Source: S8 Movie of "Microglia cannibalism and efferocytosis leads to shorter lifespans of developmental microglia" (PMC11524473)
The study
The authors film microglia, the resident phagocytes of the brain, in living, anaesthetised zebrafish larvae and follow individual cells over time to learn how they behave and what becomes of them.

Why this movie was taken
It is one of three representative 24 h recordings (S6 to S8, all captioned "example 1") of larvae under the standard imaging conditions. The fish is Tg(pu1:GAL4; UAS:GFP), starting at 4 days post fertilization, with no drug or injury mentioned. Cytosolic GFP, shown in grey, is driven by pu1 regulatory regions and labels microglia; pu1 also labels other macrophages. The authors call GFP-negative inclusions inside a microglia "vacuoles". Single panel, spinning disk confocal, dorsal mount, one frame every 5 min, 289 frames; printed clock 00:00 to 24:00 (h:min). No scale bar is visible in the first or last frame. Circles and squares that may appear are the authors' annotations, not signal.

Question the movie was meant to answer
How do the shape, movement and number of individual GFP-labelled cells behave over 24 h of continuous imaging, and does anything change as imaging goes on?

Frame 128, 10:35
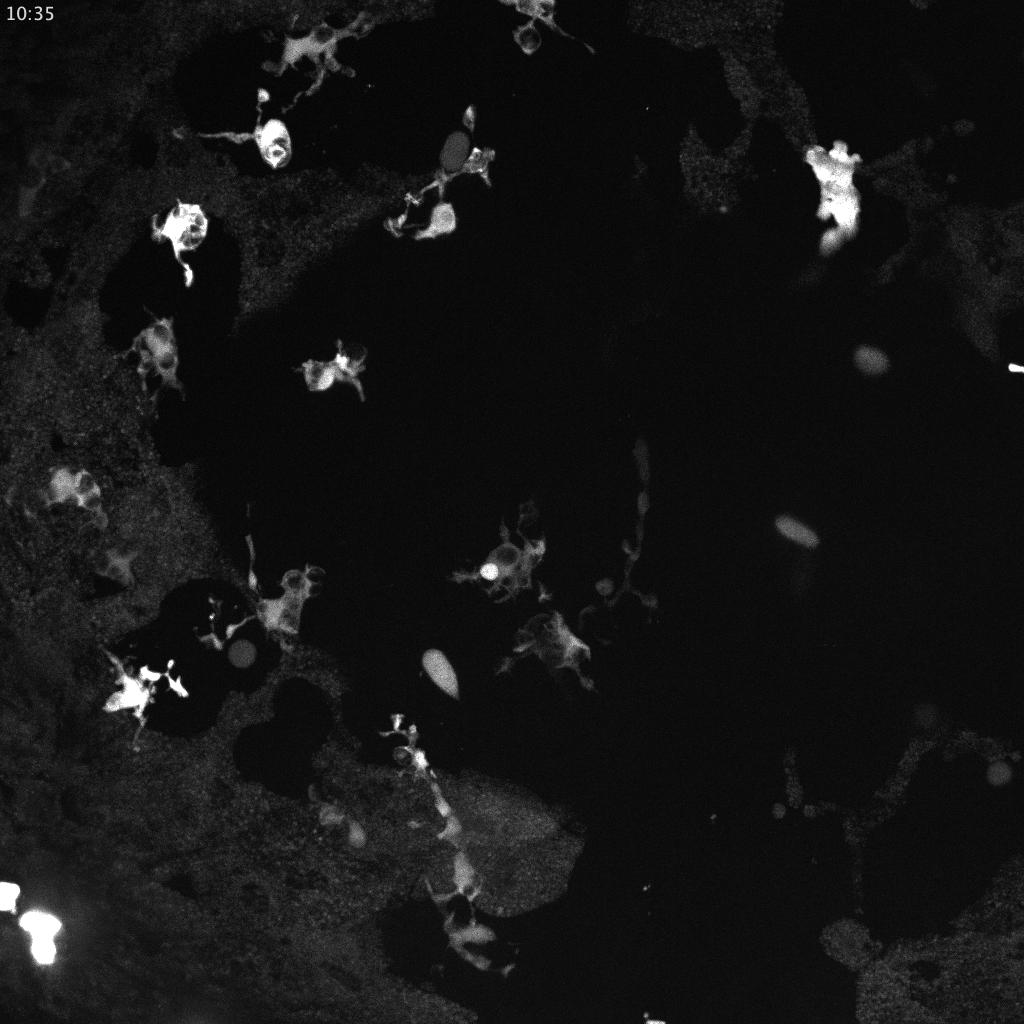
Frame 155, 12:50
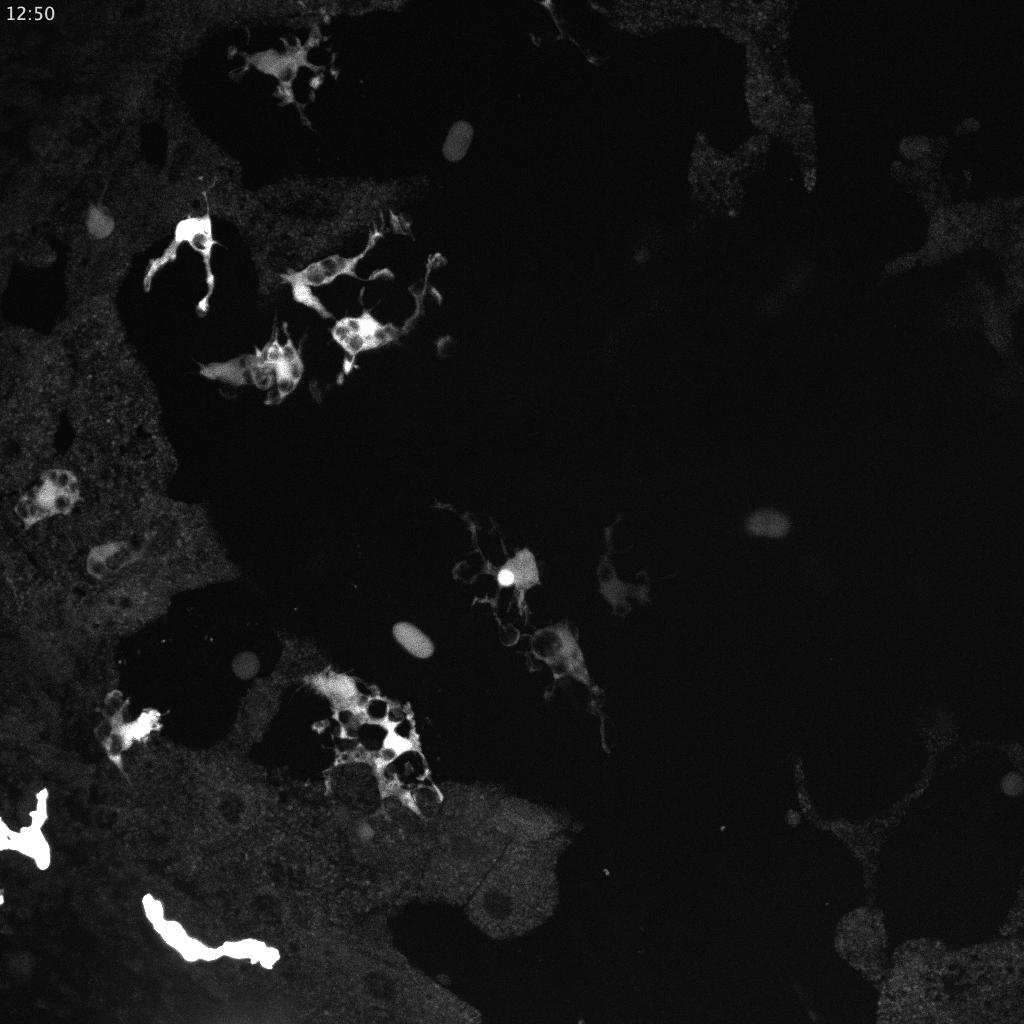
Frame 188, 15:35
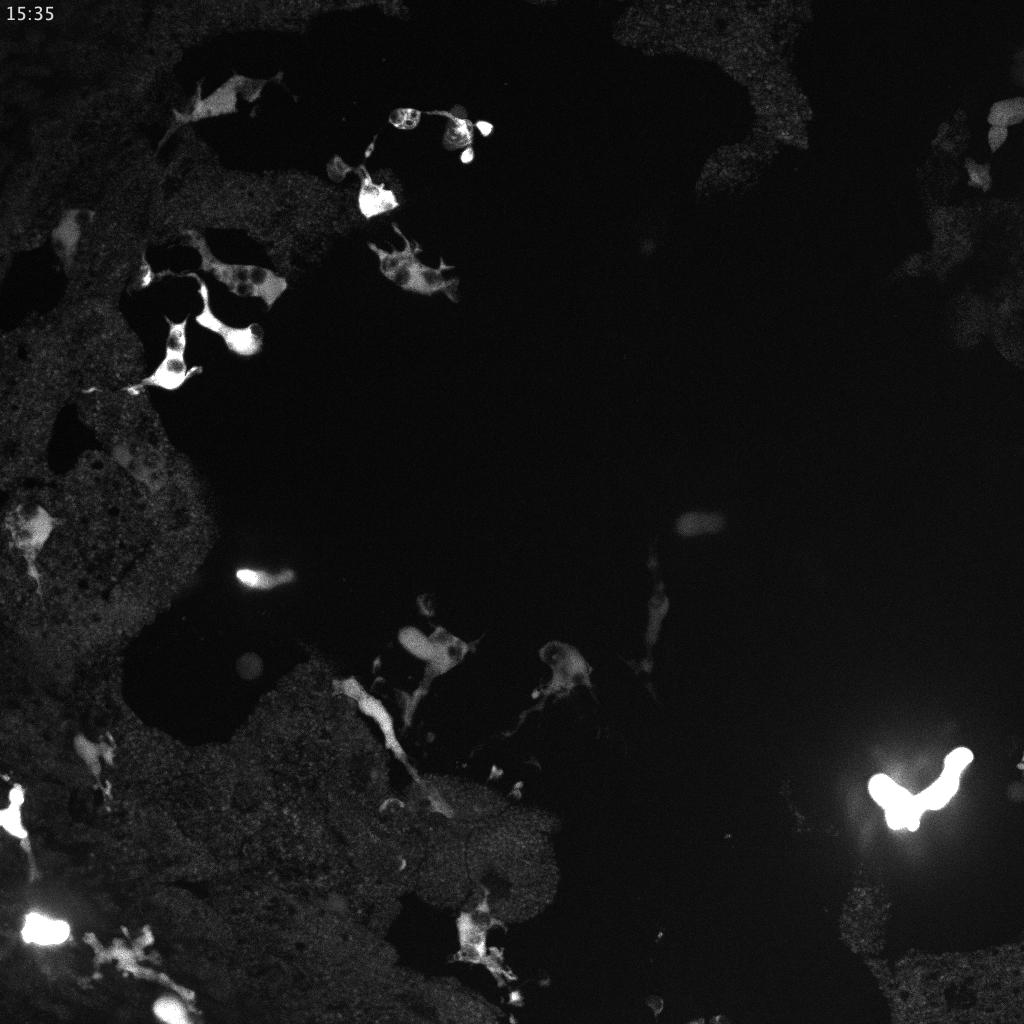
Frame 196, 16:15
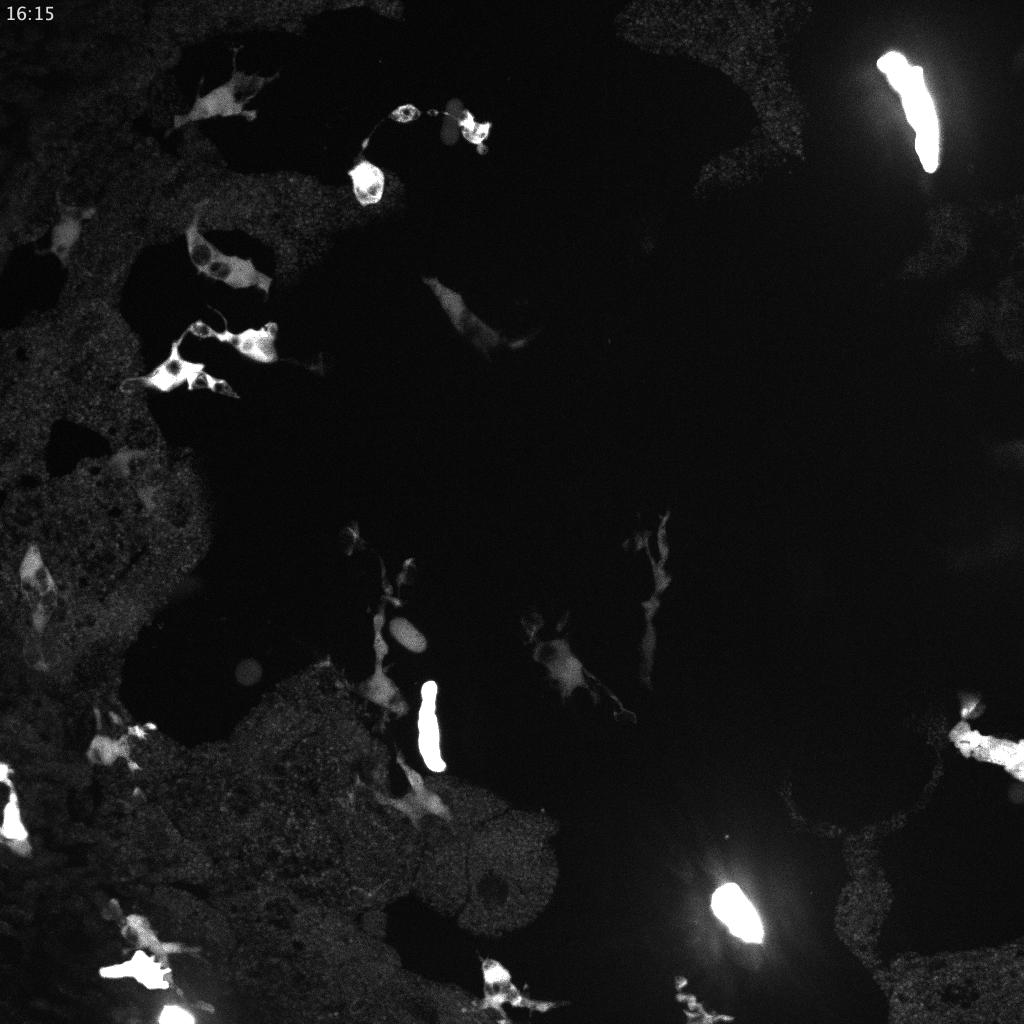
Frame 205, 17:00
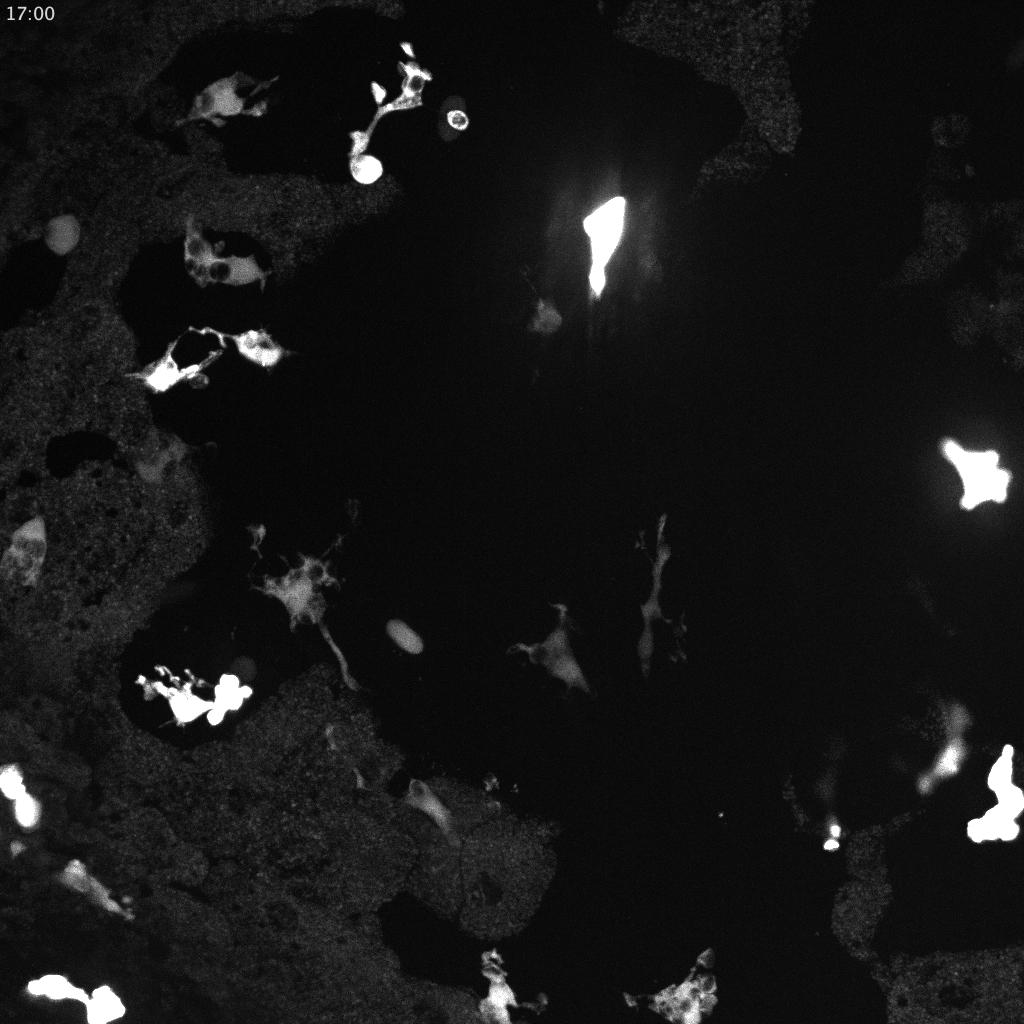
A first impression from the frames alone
The microglia that ate a whole corpse probably survives about 10 h at the feeding site, then leaves as a long spindle together with a neighbour. Seen: from 10:15 the host carries one very large vacuole, and a cell in that position stays with only modest shape changes through about 19:50. By 20:30-20:35 it and the dim neighbour have both become thin bipolar cells. At 21:15-21:55 long thread-like cells lie further down, along a diagonal close to the path of the early blood streaks. Inference: a whole-corpse meal was followed by a long sessile, digesting phase and then by migration, not by death. Near-simultaneous elongation of two cells suggests a shared cue or a shared perivascular route. The notes do not follow the host beyond early digestion. Any idea that eating shortens a microglia's life needs this survivor counted.

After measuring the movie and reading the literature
Brain cell eats a corpse, digests it, leaves
One fish microglia that took in a whole dead cell stayed in place for about eleven hours while the large bubble holding its meal shrank away, and then crawled off alive, although the paper reports no cell that lost all such bubbles within a day.

The first reader's central claim holds for the one cell it concerns: the microglia that took in the very bright corpse did not die after its meal. What cannot be tested here is why. The file has no depth, no phagosome or vessel marker, and no separate label for the corpse.

A dim cell came in from lower right at frames 78-86 and wrapped a saturated sphere. Between 09:10 and 10:00 the sphere's signal faded, leaving the lower cell with one corpse-sized vacuole while the upper-left cell that also touched it pulled away. The host was then viewed frame by frame at 130-185 and 236-272 and every few frames between. A body tracker supports 147-246 apart from a few losses and jumps. The cell stayed within about 12 x 19 px over 212-244.

The large vacuole shrank. The largest dark inclusion fell from about 32 px to 4-6 px and the dark share of the cell from about 0.33 to 0.01-0.02, unevenly, while cell brightness changed little. The last clear dent is at frame 234. A faint patch at 245 and darker bands in the later spindle mean that small vacuoles may remain. Digestion is inferred; expulsion is not excluded. At 20:20 the cell sent out a leading process, elongated and moved down a long thread. A spindle is still there at 24:00, but after frame 269 identity is less sure.

The companion part is not supported as stated. The neighbour was already a thin spindle about five hours earlier, was shorter at 212-244, and moved off about 1.5 h before the host. Other spindles used the region in both directions, so a common route is possible, but the vessel overlay could not decide.

The paper already reports that some cannibal microglia are intact at 24 h (Fig 3G), and 11-13 h of survival does not conflict with death within three days. It also states that none of 12 cells went from vacuole-containing to vacuole-free (Fig 2E). This host comes close to doing so, and may do so fully. In S7 a second eater appears to live on but keeps its vacuoles, so large-vacuole loss is 1 of 2 eaters followed. Phagosome resolution in microglia is established, and engulfment is known to depend on digestion. I therefore call this a new case of a known kind, bearing on the irreversibility argument through one cell. A link between finishing the meal and leaving is untested.

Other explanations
1. Identity swap: about 5%. Against: shape and vacuole carry over between frames; no burst. For: the tracker slips listed, and viewing is only sampled at 185-236.
2. The upper-left cell took most of the corpse: about 10%. For: it touches the sphere and overlaps at 111-121. Against: the corpse-sized vacuole stays in the lower cell.
3. Vacuole ejected or handed over: about 12%. For: the neighbour above touches the host at 135-145. Against: gradual shrinkage for hours afterwards and no free inclusion seen.
4. Small vacuoles persist but are hidden by projection, focus or low signal: about 50%. This would leave the shrinkage of the large vacuole intact but remove the conflict with Fig 2E.
5. Shared cue or perivascular route: about 25%. For: parallel down-field motion after 247; a third spindle comes down at 262-270 and a spindle goes up at 276-281; the host arrived along the same diagonal. Against: neighbour and host are out of step. Vessel overlap is untestable (field shift about 75 px; early streaks fill the area).
6. General late-movie decline drives elongation and leaving: about 35% as a contributor; not excluded.

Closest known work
Nearest: PMC11524473 (opened, source). Same: whole-microglia uptake, and some eaters alive at 24 h. Left as new: one continuous record of an eater whose large vacuole shrinks almost to nothing before it leaves.
PMC11527359 (opened, passages; primer): repeats that eating leads to necroptosis; says it is unclear why and which cells.
PMC9674339 (opened, passages): zebrafish microglia engulf one neuron at a time, and engulfment depends on digestion. Differs: neuronal cargo; no departure after the meal in the passages read.
PMC13125305 (opened, passages): phagosome compaction and resolution are normal steps; vacuoles accumulate without cathepsin B. Differs: no single corpse followed for 10 h in the passages read.
PMC8651297 (abstract in search only): precursors use hyaloid vessels as a route in zebrafish.
PMC9592609 (abstract in search only): in mouse, microglial debris is cleared mainly by astrocytes.

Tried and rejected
Mask-overlap tracking (swapped cells). Body-peak tracker outside 147-246 (failed). Vessel-path overlay (uninformative). Mask values at 200-203 (glare). Simultaneous elongation of host and neighbour (measured, not supported). Identity after frame 269 is less certain because a third spindle overlaps.

